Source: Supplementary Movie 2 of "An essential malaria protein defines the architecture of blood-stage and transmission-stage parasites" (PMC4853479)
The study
The authors investigate PfMOP (PF3D7_0917000), a parasite protein of previously unknown function, in blood-stage parasites. Inside a human red blood cell the parasite becomes a multi-nucleated schizont, which is divided into daughter cells (merozoites) that leave the host cell at egress. In the 3D7-PfMOP-DD line, PfMOP carries a destabilization domain: it is stable with the ligand Shld1 and degraded without it, giving a partial knockdown.

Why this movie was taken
To follow live egress of late-stage parasites cultured without Shld1 (knockdown); a companion movie shows the same line with 0.25 µM Shld1. Single-panel brightfield, greyscale, no fluorescent marker. Infected cells adhere to a concanavalin A-coated dish at 37 °C; 60x objective. Images were taken every 1–5 s; the printed clock runs from 00 to 60 s. Scale bar 5 µm.

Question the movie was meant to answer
How does egress proceed in a schizont cultured without Shld1, and what happens to its merozoites?

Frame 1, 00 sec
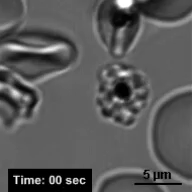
The cell at the centre is a late schizont, a *Plasmodium falciparum* parasite that has nearly filled its red cell and is close to releasing its progeny. Closely packed lumps about a micrometre across, the size expected of merozoites, surround a compact dark body. That body is haemozoin, the crystallised haem left from haemoglobin digestion, which stays behind in the residual body. The cell's scalloped outline suggests that the host membrane is drawn tightly over the parasites, with little haemoglobin-filled cytosol left, unlike the smooth, evenly grey uninfected red cells nearby.

In normal development, new plasma membrane and an inner membrane complex enclose each nucleus and its organelles until the daughters separate. From other work, the kinase PKG then triggers release of the protease SUB1, the parasitophorous vacuole breaks down, and the red cell membrane is weakened and bursts, scattering merozoites within seconds.

Without Shld1, PfMOP is depleted but not absent. The test is whether this schizont can still open its host cell, and whether its daughters come apart as separate, dispersing cells. At 00 s the host cell has not visibly ruptured and no merozoite lies outside. Brightfield cannot show whether the vacuole membrane is intact or whether every daughter is fully divided.

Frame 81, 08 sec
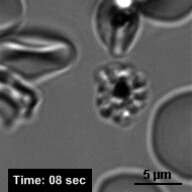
The schizont is still closed, but its daughters are rearranging inside it, probably among the last steps before the host cell opens. For the first few seconds the parasite barely changed. From about 5 s the packed lumps shifted, and by 8 s several stand out as elongated bodies pointing outward around the haemozoin, with clearer gaps along the side and deeper notches in the outline. The whole cluster is no wider, and no merozoite has left.

In other live studies, schizonts take on a flower-like form during roughly the last ten minutes, as the vacuole swells and the host cytosol shrinks (PMC3564835). This cell already looked scalloped at 0 s, so that stage had probably been reached earlier. The faster movement now would fit daughters gaining freedom as the vacuole membrane gives way, which in other work happens shortly before the red cell ruptures (PMC4608996), though a small tilt or focus change of the cell could add to the effect. The haemozoin stays central, so the daughters remain grouped around the residual body. PfMOP knockdown has not prevented this rearrangement, but whether the daughters are fully separate is still untested.

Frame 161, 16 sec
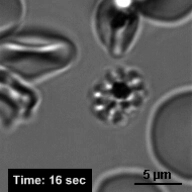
The schizont has rounded up and its daughters now form a rosette around the haemozoin, but they remain held together. The rearrangement that began at 5 s continued and sped up rather than pausing: by 9 s daughters on one flank had shifted and parted, that flank bulged by 12–13 s, and the largest shifts came between 14 and 16 s. By 16 s many daughters stood as separate-looking, radially arranged bodies with clear gaps between them. The cell became slightly wider but shorter, so this is mainly a change of shape and packing rather than strong swelling.

A faint, smooth rim now spans several of the notches, suggesting that a surrounding membrane has come away from the daughters and still confines them. That would fit vacuole breakdown inside a weakening red cell, although some rotation or tilt of the cluster probably contributes, and a small opening in the membrane could go unseen. No merozoite has escaped. The depleted parasite therefore still forms distinct-looking daughters, but their gaps do not rule out attachments near the residual body; dispersal remains the test.

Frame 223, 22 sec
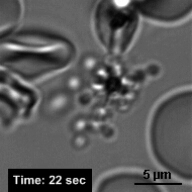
The schizont has opened its host cell, and egress is under way. The smooth confining outline broke down between 16 and 17 s, when a first daughter bulged out at the side away from the neighbouring infected cell. Two or three bodies protruded there by 18 s. More then spread outward, so that by 22 s the group spans about 11 µm, up from roughly 6 µm. Several round, merozoite-sized bodies now stand apart with clear medium around them; their differing contrast probably means they lie at different heights.

PfMOP knockdown therefore did not block rupture here, and at least some daughters have separated. Release is incomplete, though: a knot of bodies still surrounds the haemozoin, and others lie in short chains. Spreading over several seconds is not in itself a defect, since the companion schizont kept with Shld1 took three to four seconds after opening to spread its merozoites over a similar distance. What differs is the arrangement: that parasite's pigment soon came to lie at the edge of its spreading progeny, whereas here it stays at the centre of a ring. Incomplete division could hold these daughters, but so could residual membrane, stickiness or the coated dish. Whether the knot loosens will help separate these.

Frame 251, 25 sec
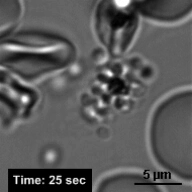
The schizont's progeny are now dividing into two groups: a few free merozoites, and a larger clump that stays around the haemozoin. One round body that lay at the edge of the spreading group is now about 10 µm from the haemozoin with clear medium around it, and others have shifted toward neighbouring red cells. Diffusion or flow could carry them this far, so their movement does not show motility. One reaches the edge of the crenated cell by 23–24 s, and at 25 s a bright, merozoite-sized spot lies over that cell. It is probably the same parasite lying at another height, and neither attachment nor invasion can be established.

The remaining dozen or so visible bodies have not scattered. Several that reached outward in short chains at 22 s now lie closer to the core, many still arranged radially around the haemozoin. This persistence strengthens the case for tethering, probably through incomplete separation at the residual body, or through membrane remnants. Adhesion to the dish alone explains the inward movement less well, but merozoite stickiness remains possible. PfMOP depletion therefore has not stopped opening of this cell, while dispersal remains partial.

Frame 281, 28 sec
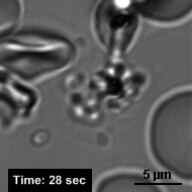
The released progeny are still shifting in groups rather than scattering: about four or five merozoite-sized bodies swing out from the haemozoin together, while a larger set stays around the pigment. This group has shifted outward by roughly 1 µm, first linked to the core by a chain of bodies and by 28 s set off by a narrow gap. If the gap is real rather than a matter of viewing angle, attachment at the residual body cannot be all that keeps these daughters together. Direct links between incompletely divided merozoites, shared membrane remnants or stickiness remain possible, and the faint edge around the group does not identify which.

The single merozoites keep drifting, one by about 2 µm, and several leave focus. The core turns and repacks but sheds few bodies. A bright body, probably the daughter that lay beside the neighbouring infected cell's narrow tip at 25 s, now bridges that tip and the core, perhaps through adhesion. Dispersal in this PfMOP-depleted parasite thus remains slow and partial.

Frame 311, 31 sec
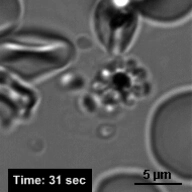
The progeny are regrouping around the haemozoin rather than continuing to break up. The small group that swung out at 28 s closed its gap by 29 s, and by 31 s most of its bodies lie against the core, which has turned and packed into a rosette about 6 µm wide. The gap was therefore temporary, or partly a matter of viewing angle. Return after outward displacement fits a flexible link, such as residual membrane or incompletely divided daughters, though stickiness or rotation of the cluster could also do this.

One merozoite, or an attached pair, is the exception, moving outward to about 5 µm from the pigment, while an oval body stands at the rosette's edge. The earlier free merozoites only drift and change focus, and none visibly invades. This PfMOP-depleted parasite opened its host cell, yet about 15 s later most of its visible progeny remain together.

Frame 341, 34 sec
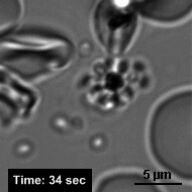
Individual merozoites are now peeling off the edge of the rosette, and one appears to have reached an uninfected red cell. A bright, merozoite-sized body lies at the rim of the neighbouring folded red cell from 32 s, and by 34 s it overlaps the cell's edge. It probably came from the loose pair seen at 31 s, although jumps this large between images leave its identity uncertain. Overlap at a different height could look the same, and there is no clear sign of invasion.

The flank bearing the oval body loses two more. A second bright body appears just outside it at 32 s, about 6 µm from the haemozoin, and drifts farther out, so it was probably shed there, though it could have come from another depth. The oval body held its place until 33 s, then was gone by 34 s, when a dim body lies about 6 µm from the haemozoin beside the brighter one; it too probably detached. Whatever holds the progeny therefore seems to give way one or two cells at a time. About a dozen bodies still surround the pigment in a slightly looser, radial arrangement, which keeps incomplete separation or membrane remnants as likely explanations for the core.

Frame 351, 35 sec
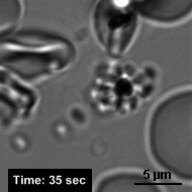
The progeny still around the haemozoin now move as one linked unit. In one second the pigment shifts about 1 µm away from the neighbouring infected cell, and most of the surrounding bodies travel with it, including the two outer ones on the far side. The nearby free merozoites shift in different directions or leave focus, so a common flow does not explain this. Tethering through incomplete separation or membrane remnants fits well, although stickiness could also couple them.

The infected cell's narrow tip stays in place as the core shifts away, so the contact I suggested at 28 s is loose at most and does not anchor the cluster. The dim body seen at 34 s has probably come into focus as a dark oval, about 6 µm from the pigment with clear medium around it, supporting complete release of that daughter. The bright body stays at the folded red cell's rim, which fits attachment, but one second of persistence is weak evidence and no entry is visible.

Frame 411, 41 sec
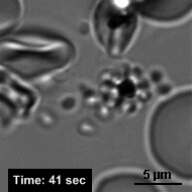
The cluster around the haemozoin is now loosening on two sides, with daughters working outward singly and in pairs. On the side facing the free merozoites, an elongated body swings out from about 38 s. By 41 s it and a brighter companion lie about 4 µm from the pigment, across a narrow gap from the rosette. On the opposite side, two bodies also stand clear, and one has moved from about 2.5 to 4 µm and reached the rim of an uninfected red cell. These gaps may close again, as at 28–29 s, but gradual loosening fits weak links yielding one after another.

The bright body I read as possibly attached to the folded red cell stands off its rim at 40 s, yet a bright body lies at the rim again by 41 s. If this is the same merozoite, its contact is intermittent and probably weak. Two free merozoites lie side by side around 38 s and then part, which slightly weakens general stickiness, though they may have been at different heights. About ten bodies remain around the pigment, still consistent with residual attachment, and no invasion is visible.

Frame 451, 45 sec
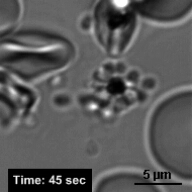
The progeny that seemed to be loosening have been drawn back, so they are probably still partly linked to the haemozoin core. The pair facing the large uninfected red cell first sat apart, at about 4.5 µm from the pigment at 43 s. By 45 s the core had shifted only about 0.5 µm farther from that red cell, while the pair moved 1.5–2 µm the same way, ending about 3 to 3.5 µm from the pigment and against the rosette. Closing in faster than the core retreats fits recoil of a flexible link, though chance drift could carry a small body this far. The daughter at the red cell's rim left it, so that contact was weak. On the opposite side, the elongated body and its companion also rejoined the cluster.

Of the outward movements at 41 s, then, neither was a lasting release. At 45 s a thin, straight edge spans the outer daughters on one flank, possibly a stretched membrane remnant, though a halo could look similar. Incomplete division remains possible.

Already free merozoites keep wandering: one moves over 2 µm and fades from focus, while another comes to lie against the neighbouring infected cell's flank. None visibly invades.

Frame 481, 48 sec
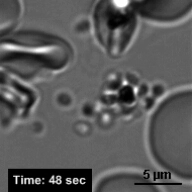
The haemozoin core again moves with most of its daughters, so much of the progeny is still coupled. The pigment shifts about 1.4 µm from the infected cell toward the large uninfected red cell, and the outer pair travels the same way, one of them now touching that cell's rim. On the trailing side a dark daughter lags and ends about 4.4 µm from the pigment, up from 3.6 µm; its link may be stretched or lost, and one such excursion cannot tell which. Dark spokes joining core and outer bodies at 47 s fit flexible connections or elongated daughters, but fade by 48 s. The straight edge seen at 45 s disappears too, weakening its reading as a lasting membrane remnant.

One free merozoite meets the folded red cell, whose rim beside it changes shape between 47 and 48 s. In other work, merozoite contact deforms red cells for a fraction of a second to several seconds (PMC4344246); that is possible here, but defocus or ordinary flexing could explain it, and no entry is visible. Another free merozoite drifts about 2 µm back toward the cluster, so proximity alone does not prove tethering.

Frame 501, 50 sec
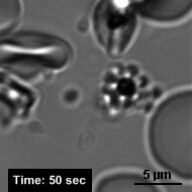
The cluster pulls itself back together while two daughters stay behind near the large red cell, so the progeny still look tethered. The dark daughter that trailed at about 4.4 µm from the haemozoin is soon at 3.6 µm, and by 50 s it has probably merged with the dim flank of the rosette, so it was not released.

The pigment and most daughters then shift about 0.8 µm toward the infected cell. The outer pair hardly moves, and faint parallel strands now span the widening gap. Stretched membrane or unfinished connections between daughters would look like this, but elongated merozoites or optical fringes could too. Contact with the red cell may be holding the pair.

About ten bodies form a clear ring around the haemozoin. The bright oval merozoite drifts to about 7 µm and fades, fitting true release. The folded red cell keeps its changed outline, with a small body at its rim but no visible entry.

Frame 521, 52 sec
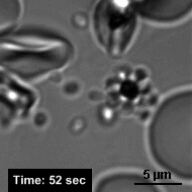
Daughters on the side facing the free merozoites work outward again, while the rest of the progeny still moves with the haemozoin. By 51 s the core shifts about 0.4 µm back toward the large red cell, and the outer pair slides along that cell's rim with it, so contact there does not pin them. By 52 s the parallel strands are no longer distinct and only one thin edge remains on that flank, weakening their reading as stretched membrane. A bright body now bulges to about 3.4 µm from the pigment and a dim oval to 3.6 µm. Neither is clearly released, since such excursions have reversed before.

The folded red cell abruptly regains its earlier form between 51 and 52 s: its crease splits and its lower rim straightens, as before 47 s, and the small body there ends up farther outside. The altered shape thus lasted about four seconds. Recovery fits either a passing deformation provoked by a merozoite or the cell's own flexing or tilting; neighbouring cells stay unchanged, and no entry is visible. Free merozoites keep drifting, one by about 1.8 µm, and changing depth, as expected of detached cells.

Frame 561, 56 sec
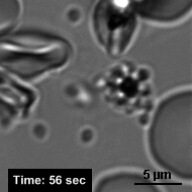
The loosening flank now sheds what is probably a true daughter. The bright body and the dim oval that worked outward at 52 s first fold back against the rosette, and by 54 s an elongated body lies along that flank. By 55 s it stands off across a clear gap, and by 56 s it is about 4.8 µm from the haemozoin, beside a free merozoite. Whether this is one merozoite or a pair is unclear, and earlier excursions have reversed. A smaller body still projects from the same flank.

On the other side, the core moves about 0.5 µm away by 55 s and then partly returns, while the outermost daughter slides about 0.5 µm along the large red cell's rim. Their separation stretches from 3.1 to about 3.8 µm. Small bodies and a thin, curved edge bridge the gap, which fits a compliant link of membrane remnant or incompletely divided daughters, although the edge could be a halo.

Free merozoites drift 1–1.5 µm and change depth. The body at the folded red cell becomes indistinct, which is not evidence of entry.

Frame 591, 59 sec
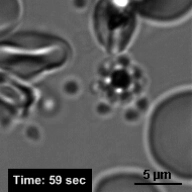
The PfMOP-depleted schizont has released at least one more daughter, while most of the visible progeny remain around the haemozoin. The elongated body shed at 56 s was probably a pair, because two bright bodies lie beside the dark free merozoite by 57 s. They separate, and by 59 s one is about 8 µm from the pigment and the other has probably reached the crenated red cell, without visible entry. The folded red cell's lower rim thickens again by 57 s with no body distinct beside it, which makes ordinary flexing or tilting the likelier cause of its earlier change.

The outermost daughter leaves the large red cell's rim by 57 s and its partner by 59 s, so those contacts were weak. When the core shifts about 1.2 µm to the infected cell between 58 and 59 s, the outer pair follows, still 3.4–4 µm from the pigment. More distant merozoites move in mixed directions, favouring a flexible link over flow. The dark body now near the rosette is probably a returning free merozoite, not a fresh release.

Some 42 s after rupture, eight to ten bodies still ring the pigment. Host-cell opening succeeded here but dispersal was only partial, consistent with incomplete division. Membrane remnants or stickiness remain possible, and linking this to PfMOP requires the Shld1 control.

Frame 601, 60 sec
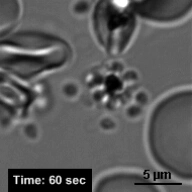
The haemozoin core and its remaining daughters shift again and open into a looser, flower-like arrangement without breaking up. The pigment moves about 0.9 µm away from the infected cell's tip and the large red cell, turning as it goes. The outer pair instead swings round it at a nearly unchanged distance, 3.3–3.6 µm. A flexible link would allow this, though one step cannot exclude chance. About eight to ten bodies still ring the pigment, now with clearer gaps between several of them, so tethering probably lies near the residual body or in membrane remnants.

The dark body beside the rosette moves outward by about 1.7 µm, to 4.3 µm from the pigment, supporting its reading as a free merozoite that was only passing. Another free merozoite drifts to the crenated red cell, where two bright bodies now sit at the edge, without visible entry. The movie therefore ends with host-cell rupture achieved but dispersal partial; incomplete division remains likely but unproven in brightfield.

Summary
A mature *P. falciparum* schizont must open two membranes, the vacuole's and the red cell's, and its merozoites must also separate from each other and from the haemozoin-containing residual body. Here the PfMOP-depleted schizont began closed and tightly packed (0 s). Its daughters rearranged from about 5 s, faster and faster, and formed a rosette inside a faint confining rim by 16 s, probably as the vacuole broke down and the red cell weakened. The host cell opened at 16–17 s. Daughters spread over several seconds, spanning about 11 µm by 22 s, and a few drifted free by 25 s. The others drew back around the pigment by 31 s. From then on the core shifted with most of its daughters, and outward excursions often reversed (28–31 s, 41–45 s, 48–50 s). Single merozoites or pairs occasionally detached, as at about 32–34 s and 55–59 s. At 60 s roughly six merozoites lay apart from the cluster, while eight to ten bodies still surrounded the haemozoin. No invasion was visible.

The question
The movie answers the question for one cell. A schizont cultured without Shld1 can rupture its host cell (16–22 s) and release some separate merozoites (25, 35 and 60 s), but many progeny stay clustered around the haemozoin for over 40 s after rupture (35, 50 and 60 s). The Shld1 companion schizont opens at 5–6 s and spreads as gradually at first, over about 12 µm by 9 s, so slow spreading is not the defect. The difference is what stays behind. With Shld1 the pigment soon lies at the edge of the group and is largely bared by about 25 s, and from 30 s bodies fill only about a third of the zone 2–3 µm from it, against about three-quarters here. Some daughters stay near the pigment even with Shld1, so the contrast is one of degree.

Joint movement of core and daughters (34–35 s, 58–59 s) supports physical coupling. Incomplete division fits best: in other work, depleting the basal-complex protein PfCINCH leaves egress intact but daughters attached to each other and the residual body (PMC6522492), and PfMOP is reported at the inner membrane complex and apical tip, with a role in building that complex (PMC7155890). Brightfield cannot exclude membrane remnants or stickiness. One cell per condition does not establish the defect; in the PfCINCH study a fifth of the control egress events also kept more than three daughters attached, so counts across many schizonts are needed.

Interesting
First, the links seem compliant: daughters move out and return (41–45 s), and the outer pair follows the core. This could mean shared plasma membrane or a flexible residual-body stalk. I am moderately confident of coupling, but not of its nature, since small bodies also drift this far by chance. Membrane and inner-membrane-complex markers, followed by electron microscopy of the same clusters, would test it.

Second, daughters leave at different times, sometimes apparently in pairs (55–57 s). Division may fail to different degrees within one schizont, perhaps because PfMOP depletion is partial. My confidence is low to moderate, since projection can mimic pairing. Tracking labelled daughters in three dimensions across graded Shld1 doses would help.

Third, the folded red cell changes shape at 47–48 s as a small body meets its rim, and recovers at 51–52 s. A deformation of about four seconds is within the range known to follow merozoite contact (PMC4344246), so released merozoites might still trigger it. My confidence is low, because a similar change returns by 57 s with no body distinct at the rim, which favours flexing or tilting. Fast volumetric imaging of labelled merozoites, with and without an invasion inhibitor such as heparin, and later counts of ring-stage parasites would test this.

